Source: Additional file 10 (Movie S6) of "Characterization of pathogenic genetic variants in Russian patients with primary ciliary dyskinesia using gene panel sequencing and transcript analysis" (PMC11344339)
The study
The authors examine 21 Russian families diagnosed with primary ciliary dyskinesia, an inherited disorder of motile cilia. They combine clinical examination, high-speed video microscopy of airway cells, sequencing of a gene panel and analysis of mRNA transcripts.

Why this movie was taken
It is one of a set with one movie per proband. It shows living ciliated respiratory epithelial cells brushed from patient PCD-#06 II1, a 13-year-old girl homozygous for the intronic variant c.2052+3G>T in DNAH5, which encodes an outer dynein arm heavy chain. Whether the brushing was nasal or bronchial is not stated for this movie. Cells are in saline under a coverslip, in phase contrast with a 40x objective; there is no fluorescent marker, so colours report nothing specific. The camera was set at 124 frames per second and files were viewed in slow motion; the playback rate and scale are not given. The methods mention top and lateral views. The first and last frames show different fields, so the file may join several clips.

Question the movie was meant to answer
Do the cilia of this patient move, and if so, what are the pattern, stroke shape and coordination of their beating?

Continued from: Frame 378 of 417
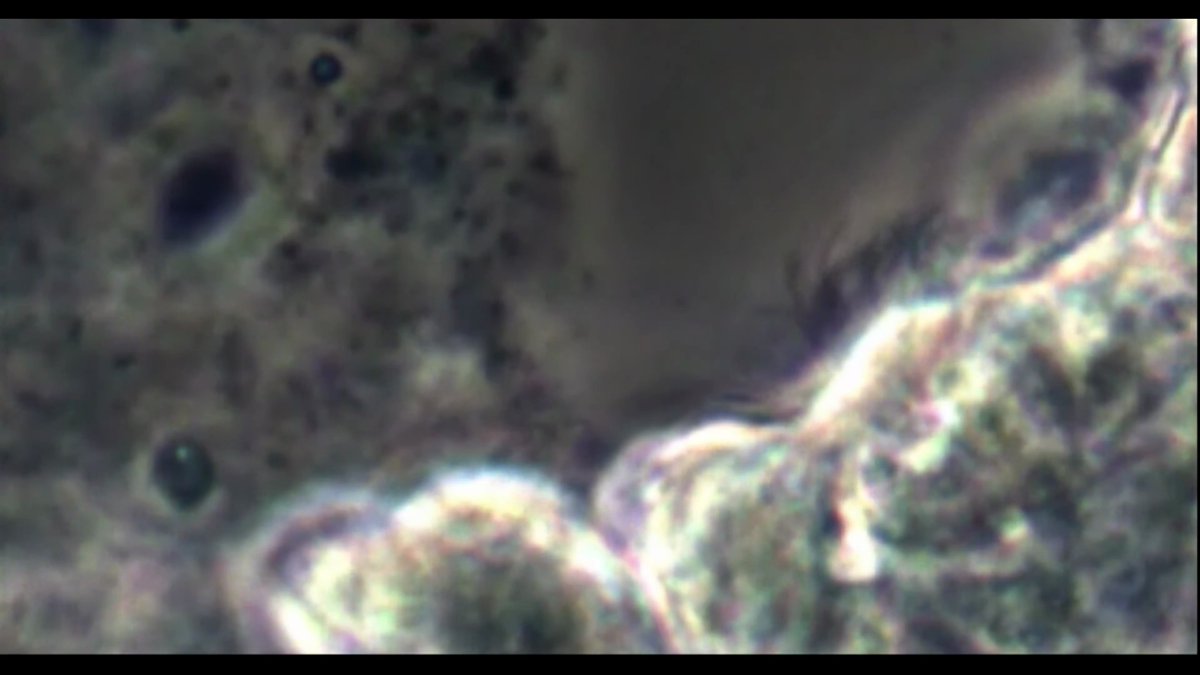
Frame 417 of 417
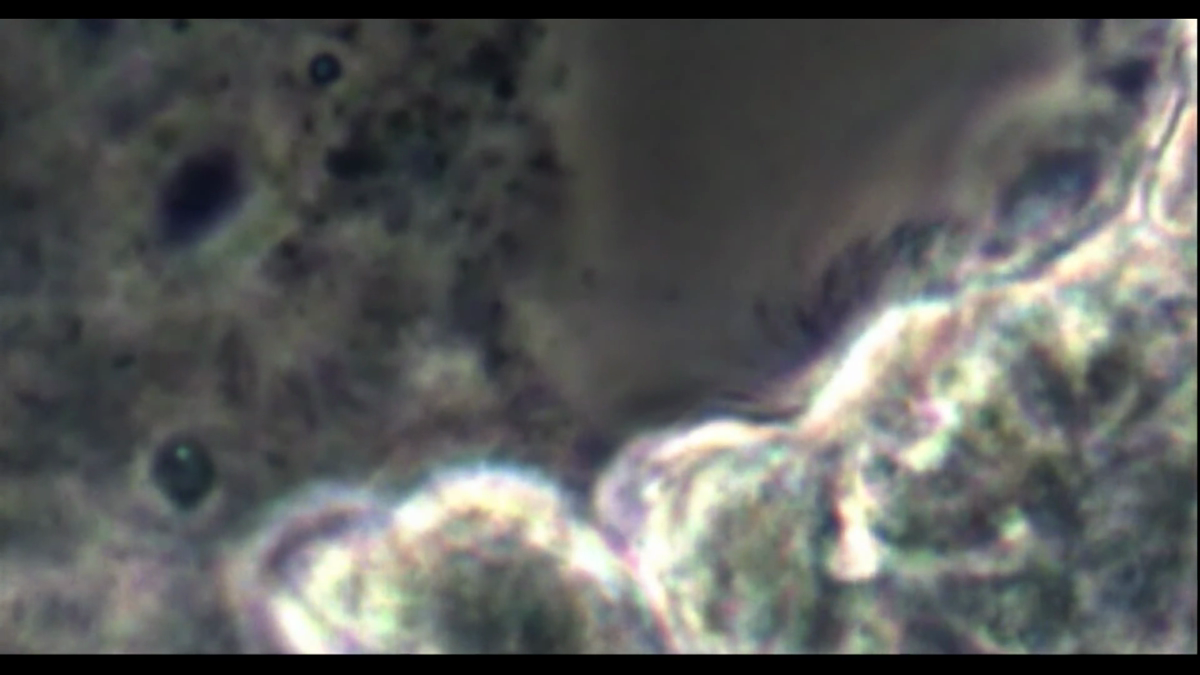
The tuft beats through to the end of the movie, so the cilia that move in this girl's epithelium do so persistently. Its shafts bow into a smooth, hooked arch, soften, and fan out as separate spikes, then finish as a lower, ragged brush with the tips at its lower edge leaning toward the neighbouring rounded cell. The fringe blurs between the sharper postures, perhaps because the shafts sweep fastest there, though tips leaving the focal plane would look similar. The cell border and the outline of the adjacent pale body stay fixed, which again points to dynein-driven bending.

Across both pieces, most visible cilia bend and recover, at tempos that differ from cell to cell: about 16 frames per cycle beside the dome in the first strip, but about 30 in this tuft. That is more movement than the immotility reported for several DNAH5 patients (PMC12310455). Inner arms may power it alone, or leaky splicing may spare some outer arms; motility cannot distinguish these. Without an ordered wave, and with only one particle seen to rock and drift above the first strip, the movie shows retained but uncoordinated motion, not effective clearance.

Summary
Multiciliated airway cells move fluid when axonemal dyneins slide microtubule doublets and bend each cilium. Outer arms normally provide power and beat rate, while inner arms shape the bend. This girl's DNAH5 variant probably weakens the outer arms, yet her cells have built dense ciliary fringes and most of the visible cilia beat. In the first piece (frames 1–221), cilia near the smooth dome cycle about every 16 frames over still cell bodies. Those beside the dip move more slowly and less regularly, about 20–37 frames per cycle. Cilia beneath the translucent body also move, although the body stays put. A free particle moves toward the dome by about two cilium lengths until it is lost near frame 125, rocking about every 18 frames. The movie cuts to a second piece at frame 222. There, one tuft bows, hooks and fans out about every 30 frames until frame 417, while strands over the neighbouring rounded cell stay still. If movie frames are unaltered camera frames, the pieces last about 1.8 and 1.6 seconds. Remaining inner arms, perhaps with some residual outer arms, probably power this movement.

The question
The movie largely answers whether and how the cilia beat. They move: the upper fringe, the shafts beside the dip, the cilia under the translucent body and the second tuft all change posture repeatedly while adjacent cell borders stay still. Their rate can be read in frames. At 124 frames per second it would be 7–8 per second beside the dome, about 3–6 near the dip and about 4 in the tuft. Healthy children's nasal cilia average 10 at 37 °C (PMC7545929), so most of this beating would be slow, but neither playback rate nor temperature is given. Coordination is poor: neighbours keep different tempos, movements fall out of step over less than a cilium length, and no metachronal wave appears. Stroke shape is only partly visible: shafts curve over much of their visible length, but hidden bases prevent measurement of amplitude or separation of power from recovery strokes. The rocking particle suggests that the cilia stir the fluid; its net drift could be bulk flow.

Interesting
1. Ciliary bending exceeds the immotility reported for several patients with DNAH5 truncations (PMC12310455). Leaky splicing may leave some functional protein, as partly functional splice products were suggested to do in an ODAD1 patient with slow but moving cilia (PMC10651219), or inner arms may suffice. Motion is clear; its cause is uncertain. Quantifying normal and aberrant DNAH5 transcripts, with DNAH5 immunofluorescence and electron microscopy of outer arms, would distinguish these.

2. Tempo differs about twofold between cells. Cells may differ in residual DNAH5 or maturity, or cilia may be hindered by material or injured by brushing. I am confident of the difference in frames per cycle, but not of its origin. Regrowing cells at an air–liquid interface, then mapping beating against DNAH5 staining cell by cell, would test whether it is intrinsic.

3. The translucent body and its dark flap stay among cilia that are moving, while a free particle nearby rocks and drifts. Simple adhesion or weak, uncoordinated force could explain the retention. Retention is clear; weak force is a guess. Tracer beads, mucin staining and gentle washing, compared with control epithelium, could separate propulsion from attachment.

